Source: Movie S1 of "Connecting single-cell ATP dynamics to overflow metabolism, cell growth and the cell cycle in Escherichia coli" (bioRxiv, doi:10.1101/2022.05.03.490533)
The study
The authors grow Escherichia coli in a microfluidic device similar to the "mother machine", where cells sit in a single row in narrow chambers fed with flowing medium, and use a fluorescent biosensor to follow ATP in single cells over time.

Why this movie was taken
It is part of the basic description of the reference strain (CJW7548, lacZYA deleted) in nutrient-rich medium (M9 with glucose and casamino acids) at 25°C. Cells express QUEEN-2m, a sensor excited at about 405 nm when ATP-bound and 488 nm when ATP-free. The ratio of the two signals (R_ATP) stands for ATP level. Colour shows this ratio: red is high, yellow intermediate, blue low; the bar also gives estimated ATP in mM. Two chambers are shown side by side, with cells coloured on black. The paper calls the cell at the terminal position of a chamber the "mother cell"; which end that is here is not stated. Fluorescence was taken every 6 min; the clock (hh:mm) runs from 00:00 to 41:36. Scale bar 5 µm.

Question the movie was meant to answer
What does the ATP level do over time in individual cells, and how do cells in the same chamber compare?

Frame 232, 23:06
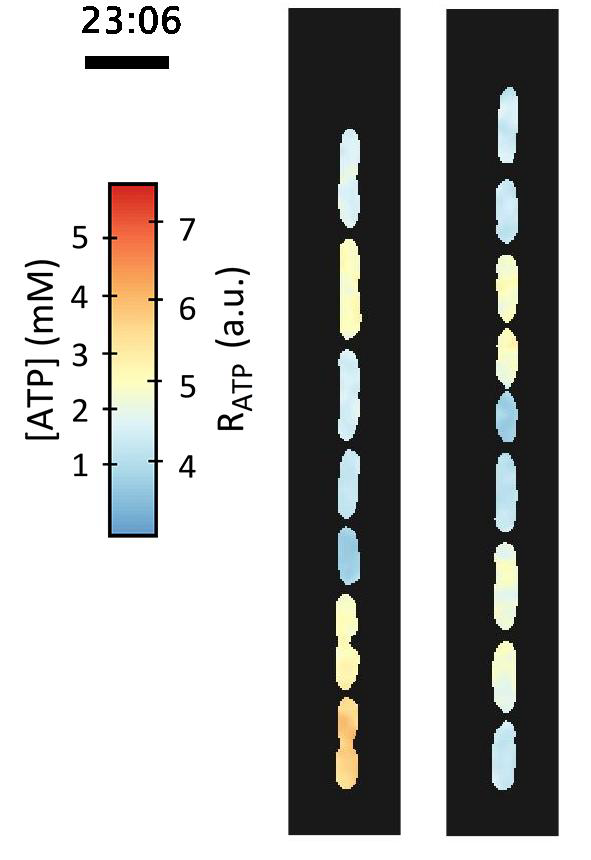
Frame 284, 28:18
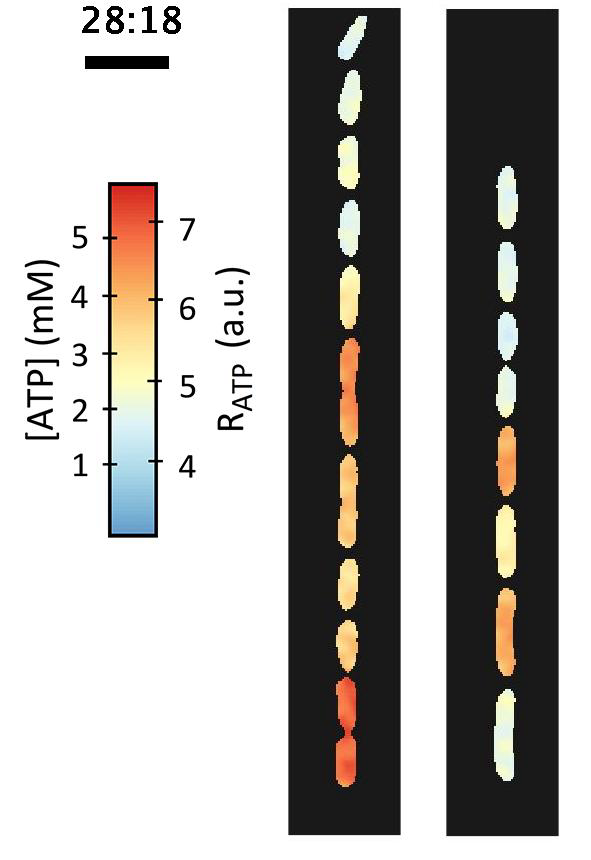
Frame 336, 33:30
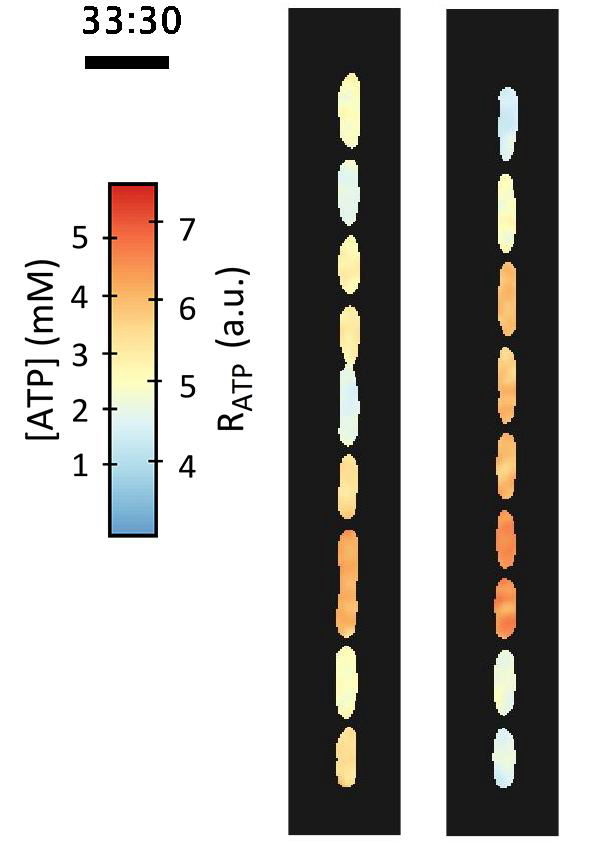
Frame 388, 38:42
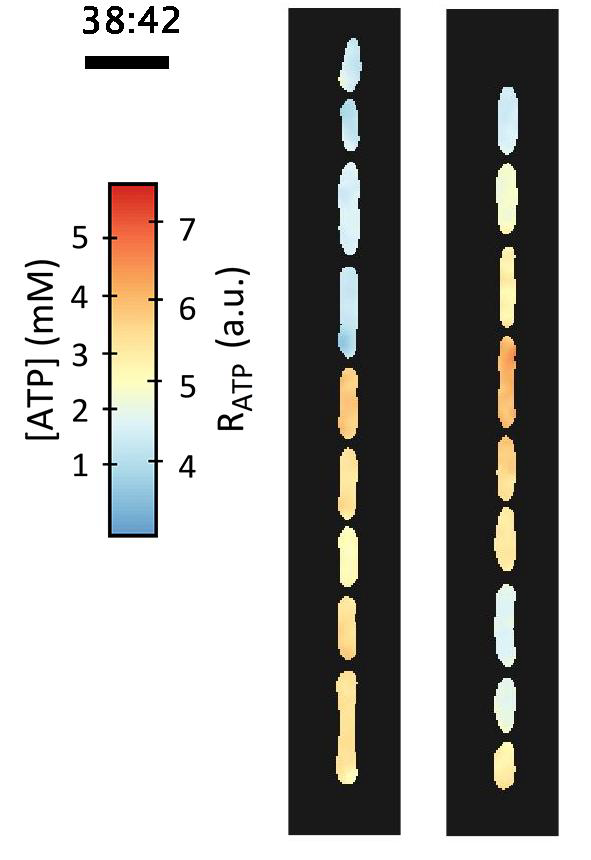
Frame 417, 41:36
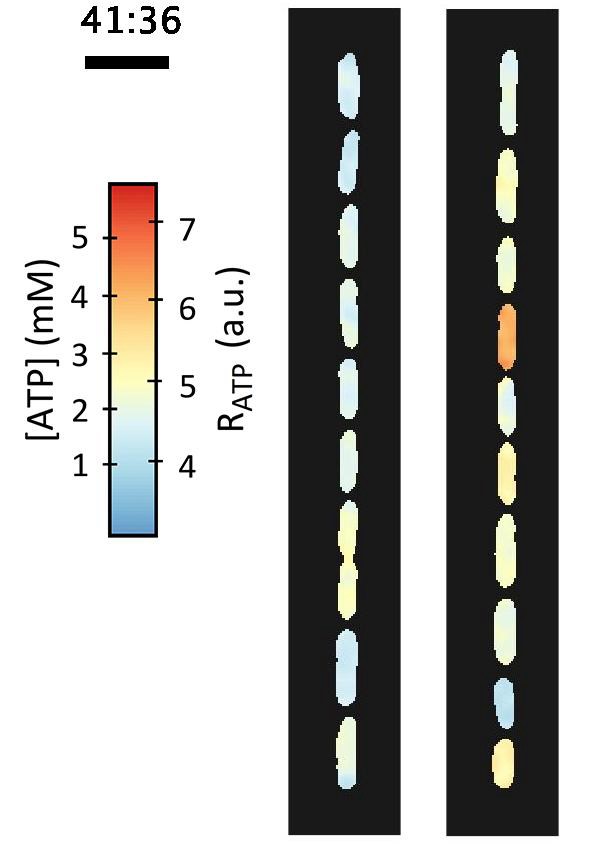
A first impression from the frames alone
End cell nearly stops growing and dividing for nine hours while its ATP stays high. Seen: the end cell divides at 31:12, then takes until 40:12 to divide again. It stays near or above 4 mM at first and then mostly near 3 mM, at a fraction of the elongation rate of the second chamber's cells. The ATP fall begins only at 39:12, after hours of slow growth, so ATP shortage does not explain the slowing. Inference: growth is limited downstream of ATP, by old-pole damage, a stalled replication or SOS-like state, or channel confinement, and ATP stays up because synthesis demand is low.

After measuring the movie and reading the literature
Slow end cell keeps ATP, and neighbours slow
One bacterium at the closed end of its chamber took nine hours instead of about two to divide while its average energy level stayed ordinary, but it never stopped growing, its ATP fell and recovered on the way, and all six cells tracked just beside it grew slowly too.

The event is real, but it is one cell cycle in one of two chambers, and its cause cannot be tested from this movie.

The cell at the closed end of the first chamber is born at 31:18 and divides at 40:18. Nine hours compares with a median of 1.7 h for 36 other end-cell cycles; its elongation rate, 0.118/h, is the lowest of 324 tracked cycles. The outline is continuous, so it is neither a replaced cell nor a missed division.

The description needs correction. The cell does not nearly stop; it elongates steadily from 2.9 to 7.9 um. Slowing began one cycle earlier, at frame 284. ATP averaged 3.2 mM but fell to 1.6, 1.8 and 1.1 mM at frames 334, 364 and 398; the late fall noted by the reader is the third. Nor was this ATP unusual for the time: normally growing end cells in the second chamber averaged 3.5 mM. ATP was already high, 4.0 mM, in the last normally growing cycle. A shortage of ATP therefore did not start the slowing, but the idea that ATP stayed up because demand fell is weakened, since ATP rose first, and rose in the other chamber without slowing.

The slowing was shared. All six neighbouring cycles at the next two positions grew at 0.19-0.26/h, below the second chamber's median and below all seven earlier cycles there (p=0.001 each; relatives, so optimistic). Growth rises with distance from the closed end in this chamber (rho 0.63, n=46) and not in the other (rho 0.15, n=62). Both sisters born at frame 284 slowed together while cells just beyond did not. This argues against a fault private to the old pole. Local conditions or inheritance through both daughters remain; removing the end cell's descendants keeps the gradient (rho 0.48, n=33), but nearest relatives are nearest neighbours, so I cannot separate them.

A low-ratio patch forms at the end cell's old pole from about frame 370. I infer an inclusion or altered sensor. It comes about 8 h after the slowing; the patch-free daughter is equally slow, over 14 frames; another patch lineage grows like its patch-free sisters.

The paper already shows that mean ATP barely predicts growth, that relatives' growth is correlated, and that pole age has no discernible average effect. None of its figures that I opened shows this cycle. Closed-end slowing in dead-end channels is known (PMC5938360), as are old-pole aggregates that do not by themselves slow growth (PMC12802146). What is left as new is one ATP trace through such an episode. I score it an extreme single case of known behaviour.

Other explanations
1) Old-pole damage confined to the end cell, about 15%. For: old-pole lineage; polar patch appears. A lasting patch is unlikely to be an ATP gradient, since ATP diffuses across a cell quickly (established knowledge); inclusion, altered sensor or autofluorescence is inferred. Against: 6 of 6 neighbours slow; slowing precedes the patch by about 8 h; the patch-free daughter after frame 404 is as slow (0.12/h, 14 frames only); a second patch lineage grows like its patch-free sisters (0.26 against 0.25; 0.26 against 0.23). An end-cell contribution remains possible: it is slower than its neighbours (0.12 against 0.19).
2) SOS/replication stall, about 8%. For: division is late and at above-usual length (132 px; most 88-110, though 125-129 at the movie start). Against: elongation itself is cut to about 30%. No reporter.
3) Friction/confinement: one form of the local-condition reading. For: known in dead-end channels. Against: outlines slightly narrower (18.2-18.5 against about 20 px), not swollen; column about 25 um; gaps between cells.
4) ATP shortage, about 5%. For: deep troughs do occur. Against: ATP high at onset.
5) Phototoxicity or sensor burden: untested; chamber 2 had the same light.
6) Segmentation or replacement artefact: under 3%.

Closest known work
Nearest opened: PMC5938360 (passages): E. coli in dead-end channels grow more slowly in longer and narrower channels and friction can stop elongation. Same geometry and closed-end slowing; differs in having no ATP, arrest only in 100 um and longer channels, and stressed cells broaden. Also opened: PMC12802146 (passages): old-pole mothers grow slightly slower and carry aggregates, whose presence alone does not slow growth; agrees with the patch result here; no ATP sensor. Source preprint (opened): mean ATP hardly predicts growth. What is left: one ATP time course through a transient, shared closed-end slowdown. Search abstracts only: PMC4185378 (QUEEN, single-cell ATP diversity), PMC11578582, PMC6792439, PMC4836754 (old-pole ageing), PMC10128053 (ATP in growth-arrested phototroph).

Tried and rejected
Cell replacement or missed division: rejected. Duplicate frames: none. Chamber-fixed debris as source of every patch: rejected for the travelling one; still possible for the end cell, whose pole does not move. Patch as cause: neither necessary nor sufficient on few cells. Slowing private to the end cell: rejected by 6 of 6 neighbours. Low ATP before slowing: not found. Position against inheritance: tried, not separable. Three troughs as unusual: not supported. Tracking in chamber 1, frames 70-95, is poor and not relied on; open-end rates are less reliable.

